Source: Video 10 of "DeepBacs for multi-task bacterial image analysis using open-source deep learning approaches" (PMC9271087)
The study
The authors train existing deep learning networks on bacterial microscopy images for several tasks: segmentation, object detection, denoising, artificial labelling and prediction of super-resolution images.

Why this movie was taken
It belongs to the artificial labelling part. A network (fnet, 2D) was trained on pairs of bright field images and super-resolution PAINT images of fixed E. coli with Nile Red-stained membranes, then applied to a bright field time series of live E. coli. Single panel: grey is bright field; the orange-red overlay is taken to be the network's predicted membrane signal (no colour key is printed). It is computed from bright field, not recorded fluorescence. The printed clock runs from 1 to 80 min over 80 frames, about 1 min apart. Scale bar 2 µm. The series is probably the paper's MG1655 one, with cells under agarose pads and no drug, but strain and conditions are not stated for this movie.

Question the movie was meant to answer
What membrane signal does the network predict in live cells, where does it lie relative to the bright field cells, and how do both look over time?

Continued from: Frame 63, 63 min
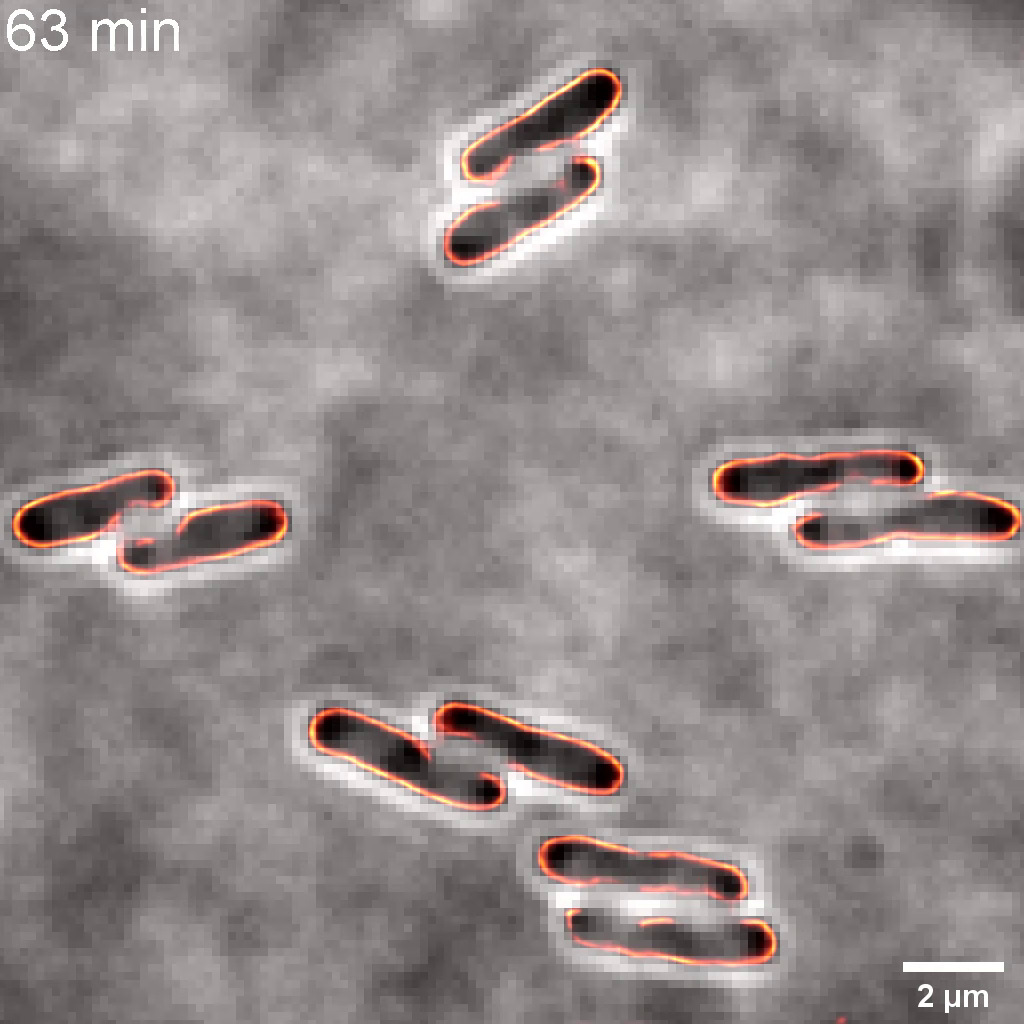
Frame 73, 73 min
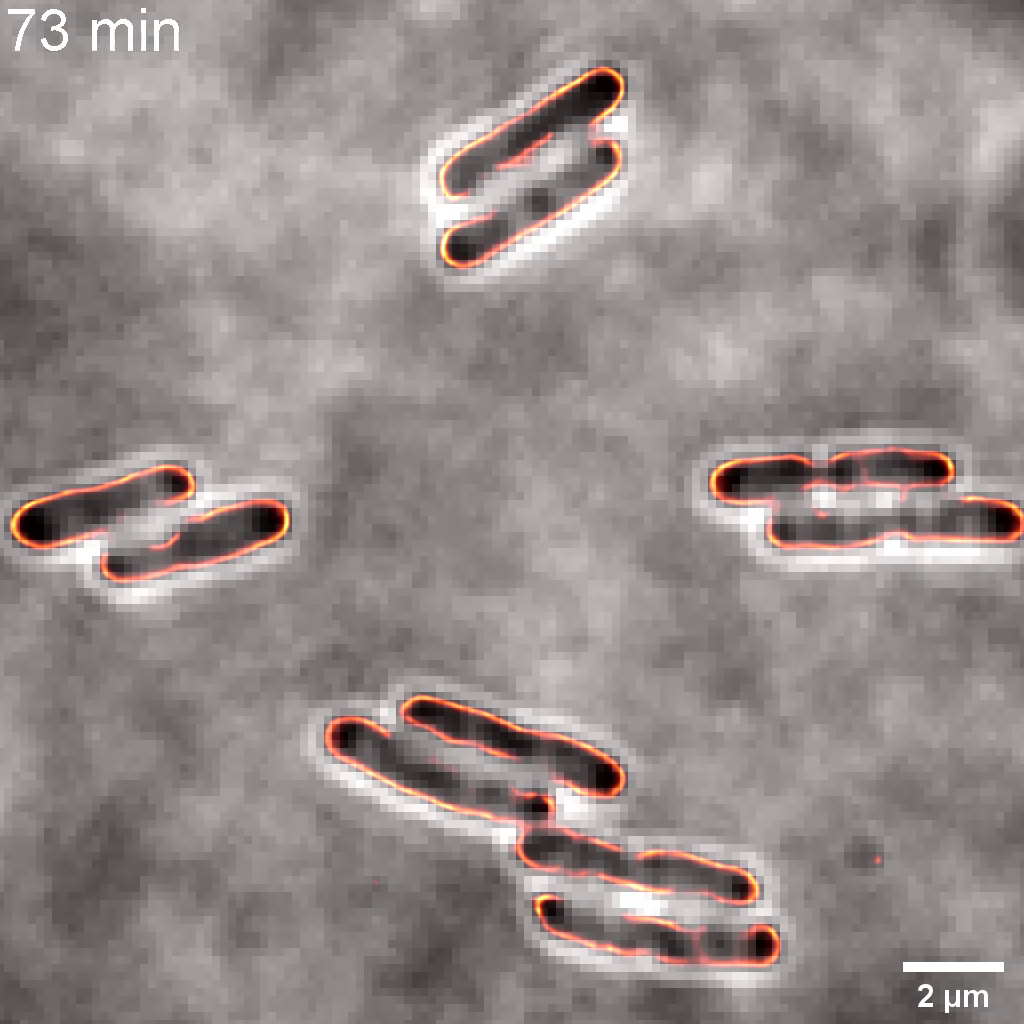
The colony has entered a second round of division, led by the right-hand sisters. In the upper one, a slight midcell dent deepens from about 68 min into a deep waist at 73 min, pale between two dark halves. Its septum is probably advancing, though closure cannot be judged. The lower sister has a shallower midcell waist. The upper lowest sister also gains a midcell notch, weaker on its shared side, so constriction is likely. All three measure about 4.8 to 5 µm. The lowest family divided earlier yet lags the right-hand one, suggesting that time since birth alone does not set constriction.

Cells lengthen by about 13 to 19% in ten minutes, so growth is not slowing. Sisters slide toward full side-by-side alignment, and the left middle sister now meets the upper lowest sister pole to pole. The predicted contours merge there, but these are unrelated cells touching, not fusing. Lines across the bottom sister lie off midcell and are probably errors.

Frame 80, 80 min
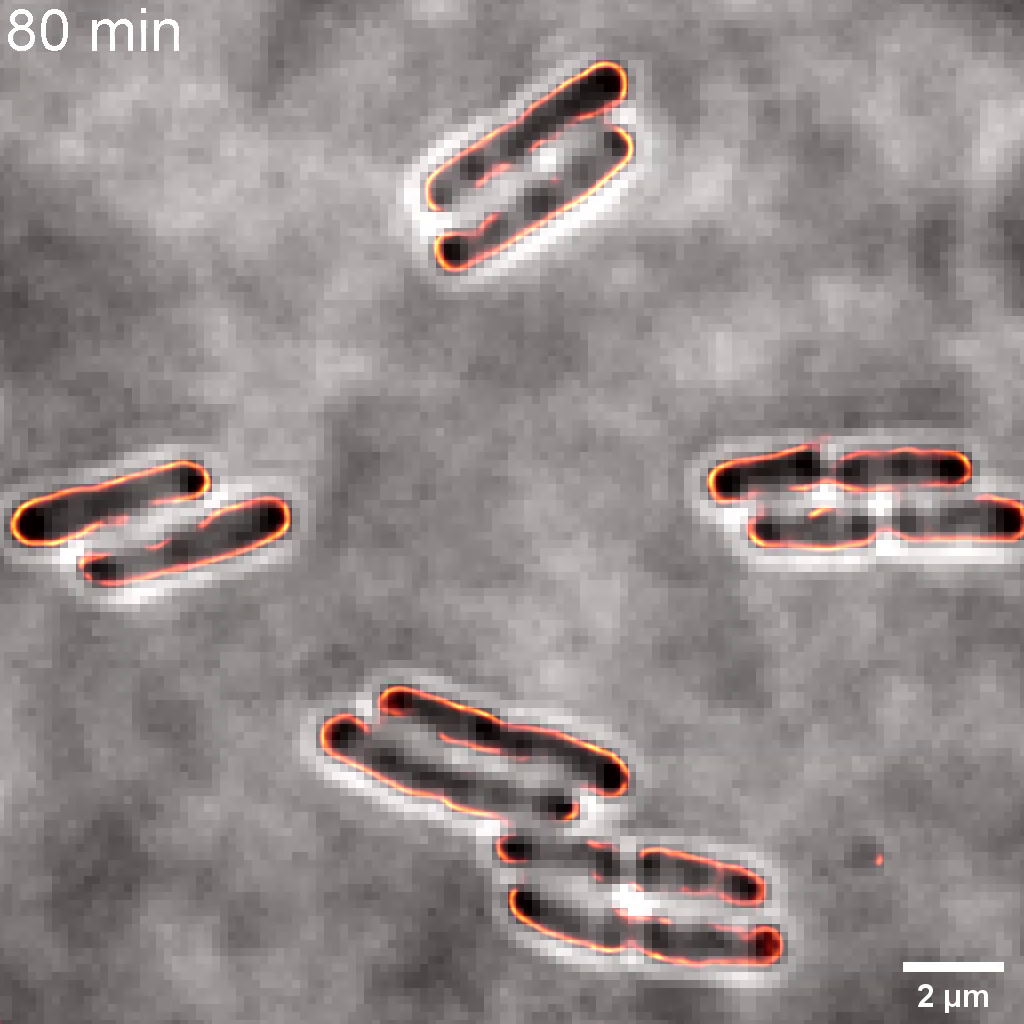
Four cells have now carried second-round constriction most or all of the way through. In the upper lowest sister, a one-sided notch deepens within about four minutes into a pale neck with a rounded predicted pole on one side and only broken membrane on the other, so septation is probably nearly or fully complete. The right-hand lower sister, only waisted at 73 min, now shows an equally clear neck, and its upper sister's halves begin to tilt out of line. The bottom sister gains a narrower midcell waist and is the least advanced. All four stay end to end, so none has visibly separated.

Cells lengthen by about 8 to 12% in seven minutes, still doubling in roughly 50 min. The middle sisters, at about 5.3 to 5.5 µm, show only shallow notches, while the shorter top and left-hand cells show no convincing paired furrow, so length may help set timing but not alone.

The left middle sister and the upper lowest one push past each other, their touching poles advancing in opposite directions. The predicted bridge between them disappears, but the network then draws little membrane on their facing sides, so it is the sliding that shows they are touching, not fused. Facing sides of other neighbours also remain poorly predicted.

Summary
Growing *E. coli* lengthen by inserting envelope, known from other work to occur mainly along the side walls, while width stays nearly constant. They then build a midcell septum, probably by FtsZ-directed wall synthesis, and split its shared wall to release daughters. Here all five cells elongated throughout, doubling in roughly 50 to 60 min with no sign of slowing. The lowest cell, already constricting at 1 min, had nearly or fully closed by 14 min. The other four constricted to near closure between about 24 and 44 min.

Sisters kept growing while joined, then left end-to-end alignment. The lowest pair slid apart gradually; the top pair snapped apart by 44 min and the right-hand pair slipped at 47 to 49 min; the left-hand and middle pairs pivoted first, then slipped at about 54 to 58 min. In the top and right-hand pairs the outer poles recoiled inward by about 0.2 to 0.3 µm; the left-hand pair drew in less, and in the middle pair only one end did. Probably elongation loaded a weakening junction until it yielded. Continued growth slid sisters alongside each other, as is usual for *E. coli* on agar (PMC2818839). A second round of constriction became clear from about 68 min, and by 80 min four of ten cells were constricted most or all of the way through.

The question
The movie answers it partly. For separate cells, the network predicts a thin, closed contour just inside the bright halo, where the envelope should lie (1 min). The contour lengthens with the cell, bends in at constrictions and becomes two facing rounded poles (14 and 44 min), so it follows growth and division plausibly. It is less reliable where sisters lie side by side: facing membranes break, hook inward or vanish (63 and 80 min), probably because halos merge. Isolated spots and off-midcell lines are probably false predictions. Without recorded membrane fluorescence, the movie cannot show that contours match real membranes or that septa are sealed.

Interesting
1. Joined pairs pushed their outer, old poles apart, but once sisters had slipped, most old poles moved little while new poles slid past each other; the top and left-hand pairs hardly spread to 80 min although their cells grew. In other work *E. coli* adheres more strongly at its old pole (PMC5856753). The hold is not absolute here: old poles recoiled at separation, the left middle one moved inward, and that of the upper lowest sister advanced nearly 0.9 µm after 63 min. The motion is clear, the cause a moderate-confidence guess. Traction force imaging, or mutants lacking surface adhesins, would test it.

2. Sisters separated abruptly with recoil (top, right-hand) or after gradual pivoting (left-hand, middle). This could reflect stored compression and how evenly amidases cut the septal wall, though side-to-side attraction could also draw the outer poles in. Confidence is low to moderate, with few pairs. Faster imaging with labelled wall and cytoplasm, in amidase mutants and on softer pads, would help.

3. The right-hand sisters constricted before or alongside the earlier-born lowest sisters, while middle cells as long or longer showed only shallow notches. Birth size or chromosome replication may set timing better than age or length alone; elsewhere, *E. coli* division follows the volume added since replication began (PMC6890467). Confidence is low given ten cells. FtsZ and replisome reporters across many lineages would test this.

